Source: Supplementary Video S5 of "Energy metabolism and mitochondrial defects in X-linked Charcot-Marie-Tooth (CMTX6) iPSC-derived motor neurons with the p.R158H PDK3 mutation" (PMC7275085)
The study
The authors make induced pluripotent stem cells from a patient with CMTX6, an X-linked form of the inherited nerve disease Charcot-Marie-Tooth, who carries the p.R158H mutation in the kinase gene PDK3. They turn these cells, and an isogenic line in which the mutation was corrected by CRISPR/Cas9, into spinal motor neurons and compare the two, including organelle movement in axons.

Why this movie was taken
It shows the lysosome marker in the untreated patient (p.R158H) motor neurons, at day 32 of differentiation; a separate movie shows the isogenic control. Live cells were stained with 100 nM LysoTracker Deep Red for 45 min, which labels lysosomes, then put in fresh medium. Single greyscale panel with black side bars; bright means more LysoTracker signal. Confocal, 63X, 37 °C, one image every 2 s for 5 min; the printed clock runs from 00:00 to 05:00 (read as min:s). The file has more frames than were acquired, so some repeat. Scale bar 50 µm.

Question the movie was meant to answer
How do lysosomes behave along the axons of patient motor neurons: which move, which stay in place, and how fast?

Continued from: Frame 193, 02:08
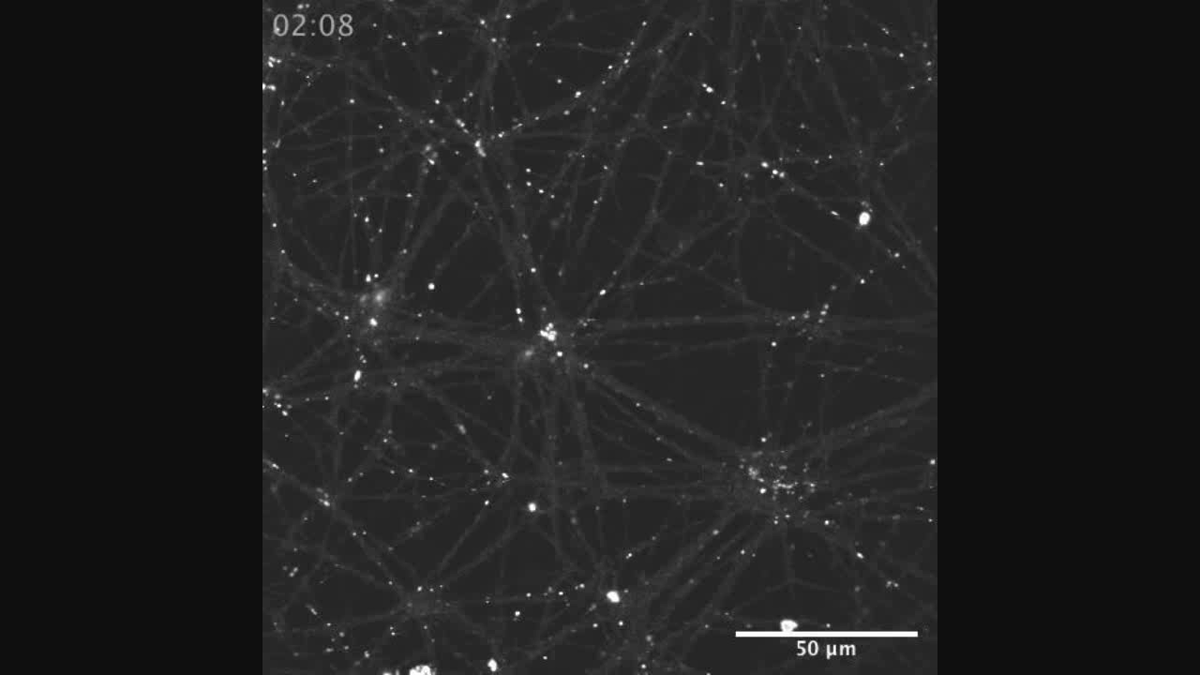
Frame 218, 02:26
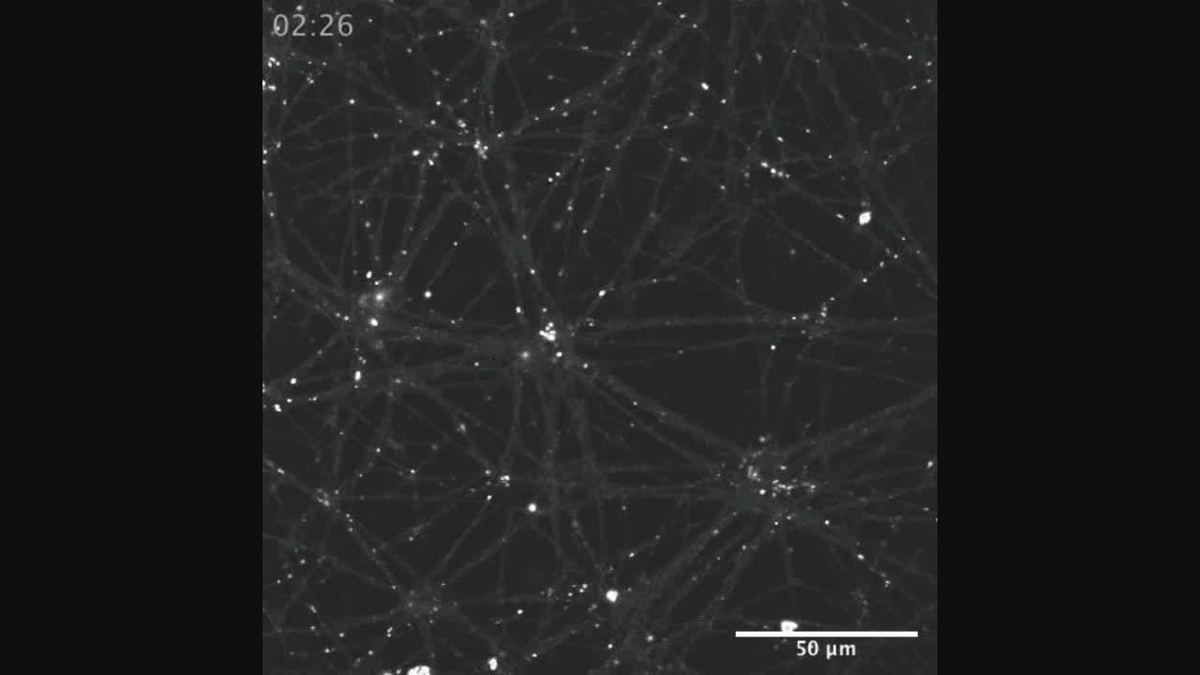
The wandering lysosome right of the left hub goes home. It holds until about 02:12, moves another 2.7 µm back toward the hub by 02:18 (near 0.45 µm/s), then stops within about 0.1 µm of the place where it had been parked for the first 100 s. The hub and nearby puncta stay put, and another lysosome runs along the same neurite from about 02:20, so a sideways neurite shift is less likely. Such an exact return fits recoil on an elastic tether, or a docking site that recaptures the organelle, at least as well as a change in motor balance.

Left of the upper junction, another lysosome creeps steadily away from it, about 3 µm in 18 s (under 0.2 µm/s), as if pulling against drag. Near the field edge below the left hub, one member leaves a group of puncta, moves about 6 µm inward between 02:14 and 02:20, then parks.

The lysosome stalled short of the central hub has now paused for about 50 s. The central cluster and largest bodies also stay in place.

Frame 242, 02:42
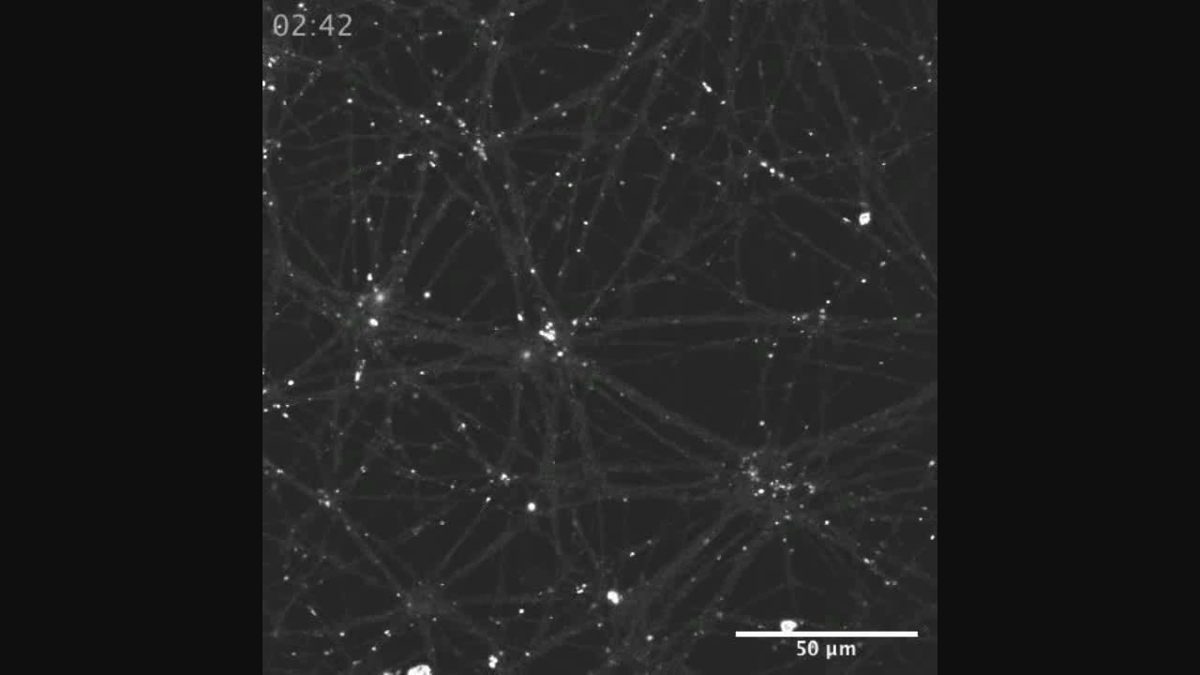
The long-stalled lysosome on the oblique neurite has restarted, so a pause of about 50 s did not mean permanent anchoring. From about 02:27 it advances some 4 µm toward the central hub by 02:32, nearly stops until 02:36, then travels on. It covers about 6 µm by 02:42, almost all in the last 4 s (near 1.4 µm/s), to lie about 7 µm from the hub's bright cluster. Motors regaining grip, or a local obstacle giving way, would explain the renewed travel in its original direction.

Left of the upper junction, a small lysosome makes the fastest sustained run so far, about 30 µm toward the junction between 02:32 and 02:42 (near 3 µm/s). On the same strand the creeper still inches the other way, about 4 µm in 16 s. As at 01:24, the run toward the junction is faster than those away from it, which could reflect different motors for the two directions.

The lysosome that returned to its place near the left hub remains parked. The central cluster and largest bodies also stay put; their immobility now far exceeds this pause, although this does not prove tethering.

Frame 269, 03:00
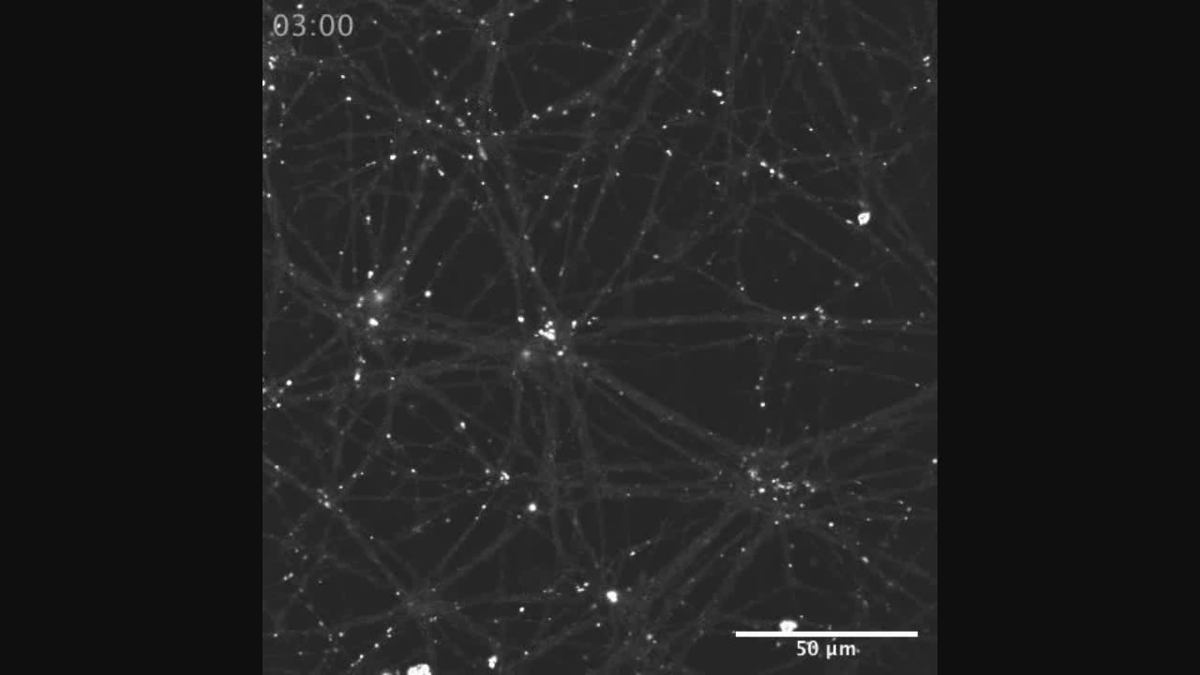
The lysosome that restarted on the oblique neurite has parked again, staying about 7 µm short of the central hub's bright cluster for the whole 18 s. This patient axon therefore moves it in bursts between stops, probably as motors engage and release or meet crowding near the hub.

Above and to the right of that hub, another also moves in bursts. It covers about 7 µm toward the arched neurite between 02:44 and 02:48 (near 1.7 µm/s), nearly halts from 02:50 to 02:56, then sets off again in the same direction, about 9 µm in 4 s (near 2.2 µm/s). An earlier lysosome ran the opposite way along this neurite.

Left of the upper junction, the creeper continues outward by only about 2 µm (near 0.12 µm/s). The fast inward runner passes it at about 02:45, and an elongated lysosome coming from behind overtakes it by 02:48, then dawdles ahead until about 02:56. If they share one axon, the creeper neither blocks the track nor is held by a general block; they may use separate microtubules.

The parked organelle near the left hub, the central cluster and the largest bodies remain in place.

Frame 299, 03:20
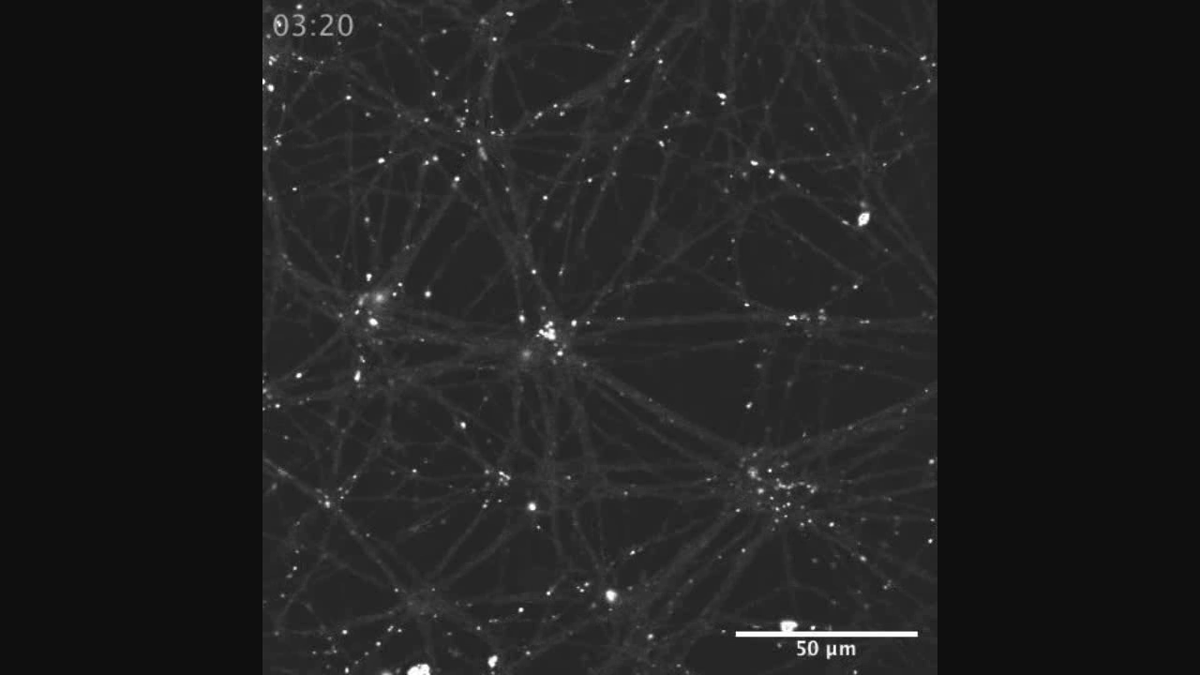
Speed differences among these lysosomes now look organelle-specific as well as local. Left of the upper junction, the elongated lysosome that had overtaken the creeper runs away from the junction, about 21 µm by 03:14 (near 1.5 µm/s), and nears the field edge. A second, rounder one comes up from behind, passes the creeper at about 03:04 and covers about 35 µm by 03:20 (near 1.75 µm/s). The creeper moves the same way by only about 3 µm in 20 s. If all three share one axon, general energy supply or track quality cannot easily explain the gap; motor number, opposing motors or drag on the cargo could. The strand may, however, bundle several axons.

Left of and below the left hub, one lysosome sets off at about 03:06 from beside a parked one and runs about 18 µm into that hub by 03:20 (near 1.4 µm/s), while its neighbour shifts only about 3 µm.

The restarted traveller still waits about 7 µm from the central cluster, nearly 40 s after stopping. The parked organelle near the left hub, the central cluster and the largest bodies also remain fixed.

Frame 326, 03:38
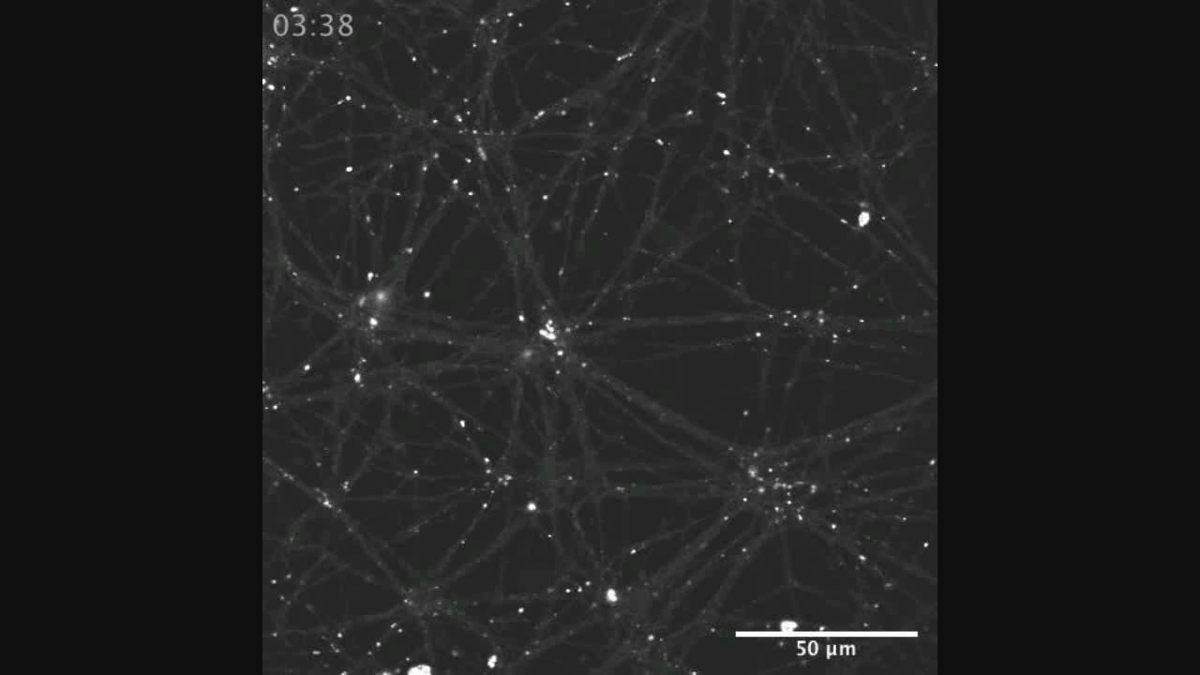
The persistent creeper finally runs, which weakens my suggestion that speed is a stable property of each organelle. Left of the upper junction, this lysosome covers about 6 µm outward between 03:20 and 03:26 (near 1.1 µm/s) before slowing again, for a total of roughly 9 µm in 18 s. The round lysosome ahead of it, apparently on the same strand, does something different: it gains about 3 µm by 03:22, holds until 03:26, then slips back about 4 µm toward the junction by 03:30 and parks. Opposite moves on one strand within seconds fit changing motor engagement better than a fixed motor complement. The creeper's earlier drag could have been a partial tether that gave way, though the dye cannot show this.

The lysosome left of and below the left hub also resumes its approach to that hub, moving about 3 µm, mostly after 03:32. The one waiting near the central cluster leaves its place at about 03:27, steps about 2 µm toward the cluster and fades, perhaps by leaving focus. The parked organelle near the left hub, the central cluster and the largest bodies remain in place.

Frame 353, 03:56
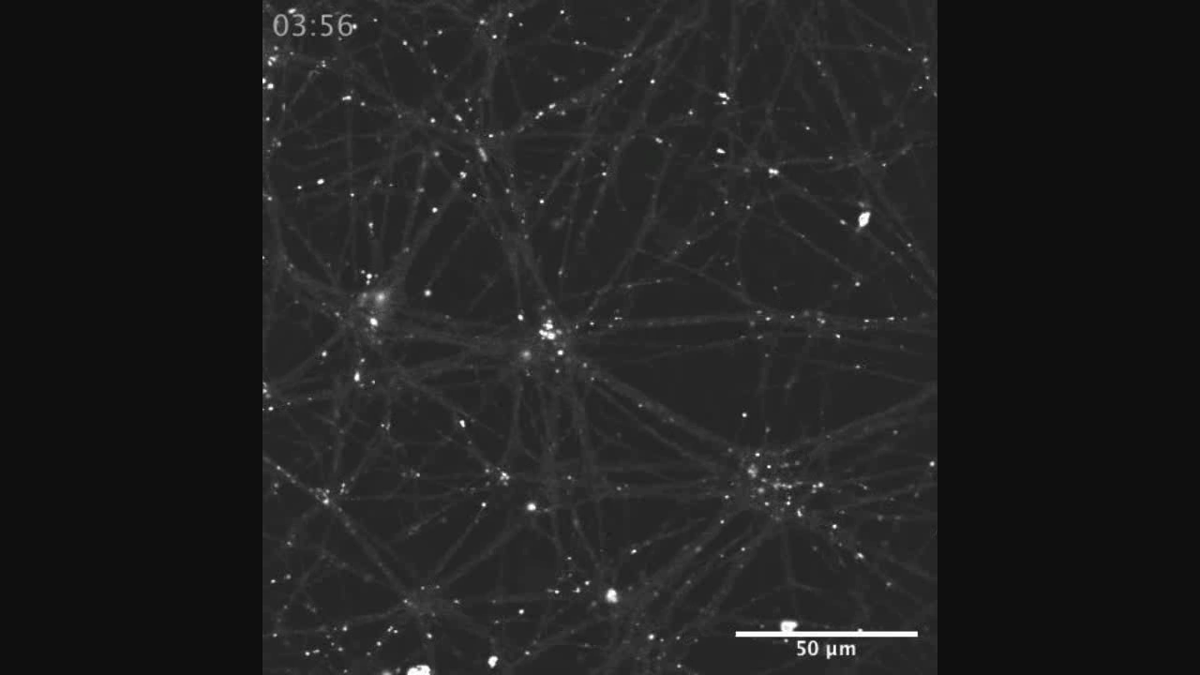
Lysosomes now pass in opposite directions on the oblique neurite between the left hub and the upper junction. One that has emerged from the hub runs outward about 23 µm in 14 s (near 1.6 µm/s). On the same neurite another edges toward the hub until about 03:46, then runs, some 9 µm in all and briefly near 1.7 µm/s. They meet at about 03:49 and both carry on. Even if the hub contains somata, dynein-driven return would account for only one of them; kinesin on the other, or bundled axons of opposite polarity, would be needed too. The lysosome approaching the hub from below and left also advances about 6 µm, roughly half after 03:52.

The creeper's release lasts: left of the upper junction it makes a second outward run. It barely moves until 03:40, covers about 7-8 µm by 03:50 (mostly 0.6-1 µm/s), then stops about 6 µm behind the parked lysosome ahead. That gap makes direct contact an unlikely cause, although both might have met the same crowded stretch, if they share an axon.

These separate starts again suggest local motor control. The parked organelle near the left hub, central cluster and largest bodies stay put.

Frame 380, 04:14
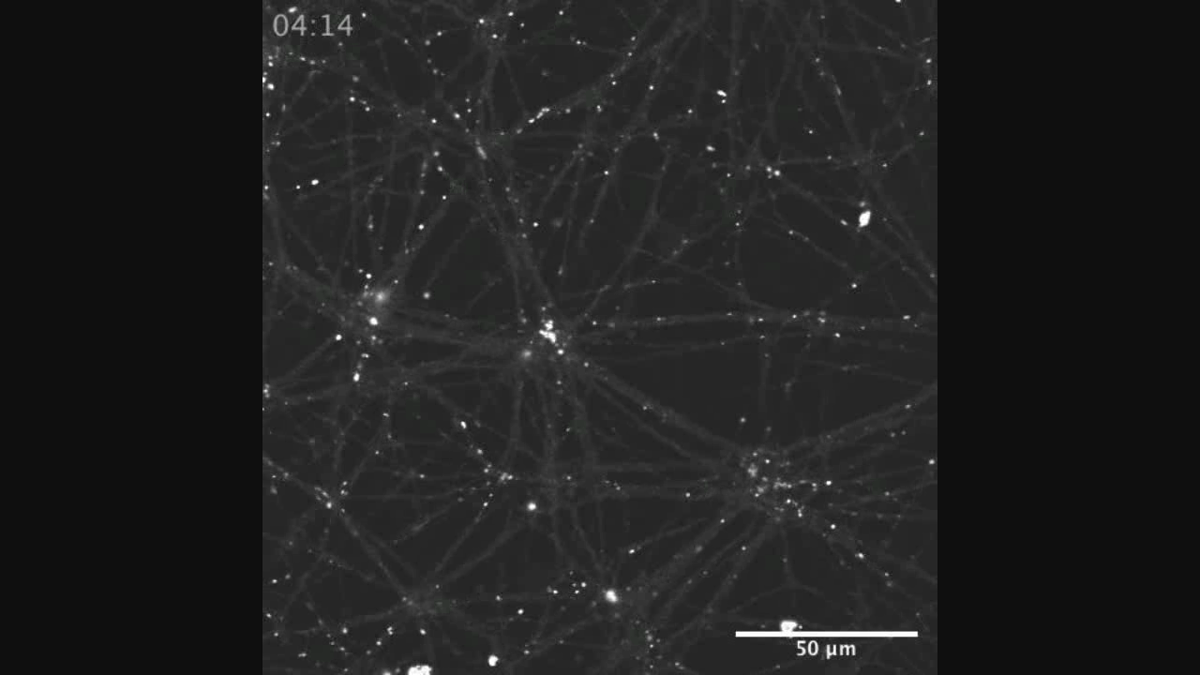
Three lysosomes advance toward hubs on different timetables, so transport is still being switched locally. The one approaching the left hub from below and left keeps going for about 5 µm until 04:04 (near 0.6 µm/s), then parks again. The one on the oblique neurite toward the same hub, which had just run, only edges about 3 µm until 04:10, then gains nearly as much in the last 4 s. Between the upper junction and the central hub, another creeps until about 04:02, covers roughly 5 µm toward that hub by 04:08, then stops. Shared inward movement would fit dynein-driven return, if these hubs contain somata.

Left of the upper junction, the former creeper slips only about 1-2 µm outward, mostly after 04:08, narrowing its gap to the parked leader to some 4 µm. Resuming so close to the leader makes a complete block in that stretch unlikely.

The central cluster and largest bodies stay fixed. Two stationary puncta near the hubs dim by 04:14, which focus could explain as readily as lost acidity.

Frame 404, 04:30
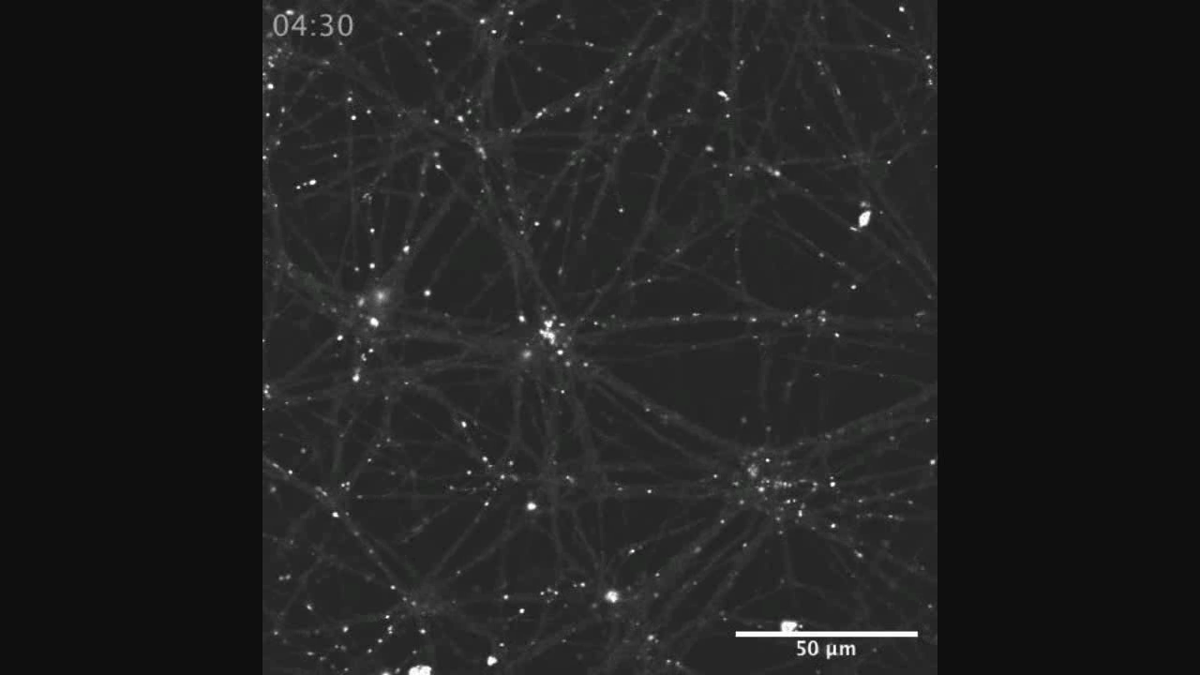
Lysosomes now gather at one place on the oblique neurite from the upper junction toward the left hub. The one that was regaining pace advances about 7 µm by 04:22 (near 0.9 µm/s), then parks some 15 µm short of the hub's bright centre, so arrival at the hub cannot explain this stop. It halts where a dimmer punctum has sat since the start of the recording, and another inward runner comes up close behind it by about 04:28. A docking or crowded site on that neurite would explain the repeat.

On the short strand just above that hub, one lysosome creeps about 3 µm away from the hub, mostly in the last 2 s, while what looks like another moves about 1-2 µm toward it, then holds. Different motors may prevail on the two organelles, though the strand could bundle axons of opposite polarity.

Right of the upper junction, a tight group of lysosomes spreads into separate puncta by 04:22, so clustering there was temporary. The creeper and the lysosome ahead stay parked about 4 µm apart.

The dimmed organelle beside the left hub is bright again without moving, favouring focus over lost acidity. The central cluster and largest bodies remain fixed.

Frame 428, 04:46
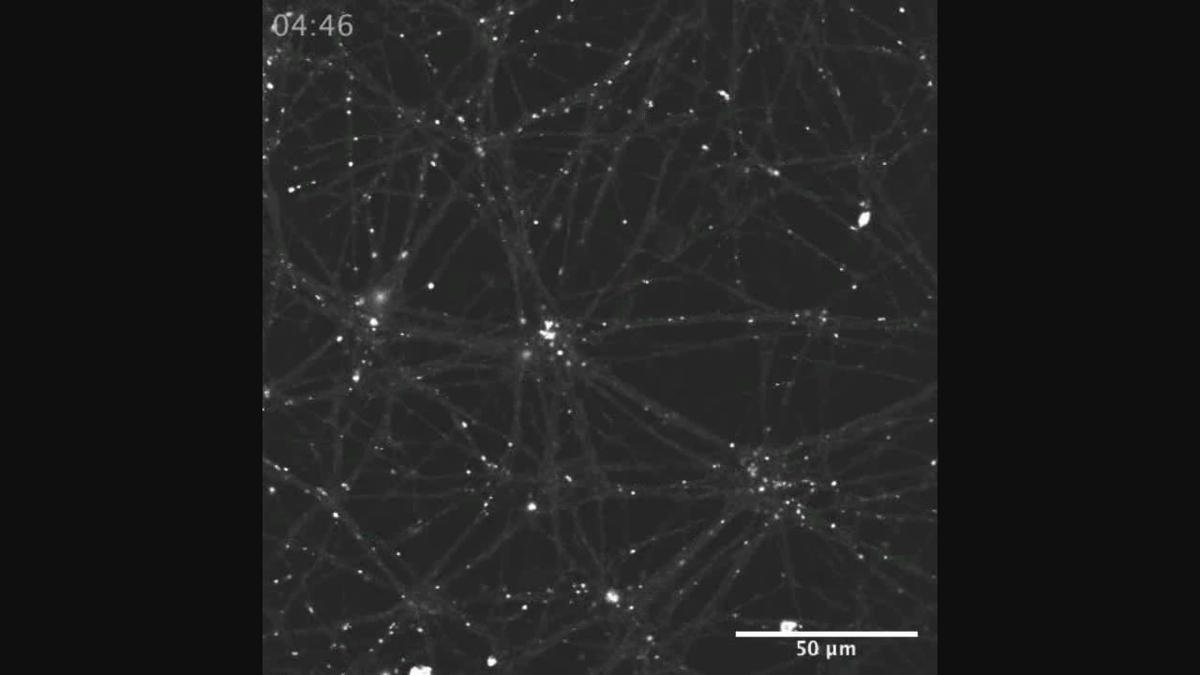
The creeper overtakes the lysosome that had been parked ahead of it, so that organelle was not blocking the way. Left of the upper junction the creeper advances about 6 µm, most of it after 04:40, merges in the image with the parked one at about 04:44 and emerges beyond it by 04:46. The parked one, recognisable by its lower brightness, has not moved. They probably use different microtubules or axons within the strand.

The lysosome right of the left hub, parked since 02:18, also moves again: it shifts about 2 µm obliquely away from the hub, mostly after 04:42, on the same path as its first excursion. Even stillness lasting minutes need not mean rigid anchoring, although a long tether or local neurite shift remains possible.

On the neurite running down to that hub from above, another lysosome travels about 12 µm hubward, half of it in the last 4 s (near 1.5 µm/s). Lower on what may be the same strand, one steps 3-4 µm away from the hub by 04:36, then slips slightly back. Opposite travel therefore persists here.

The central cluster and largest bodies stay fixed; this late restart makes five minutes' immobility weaker evidence for tethering.

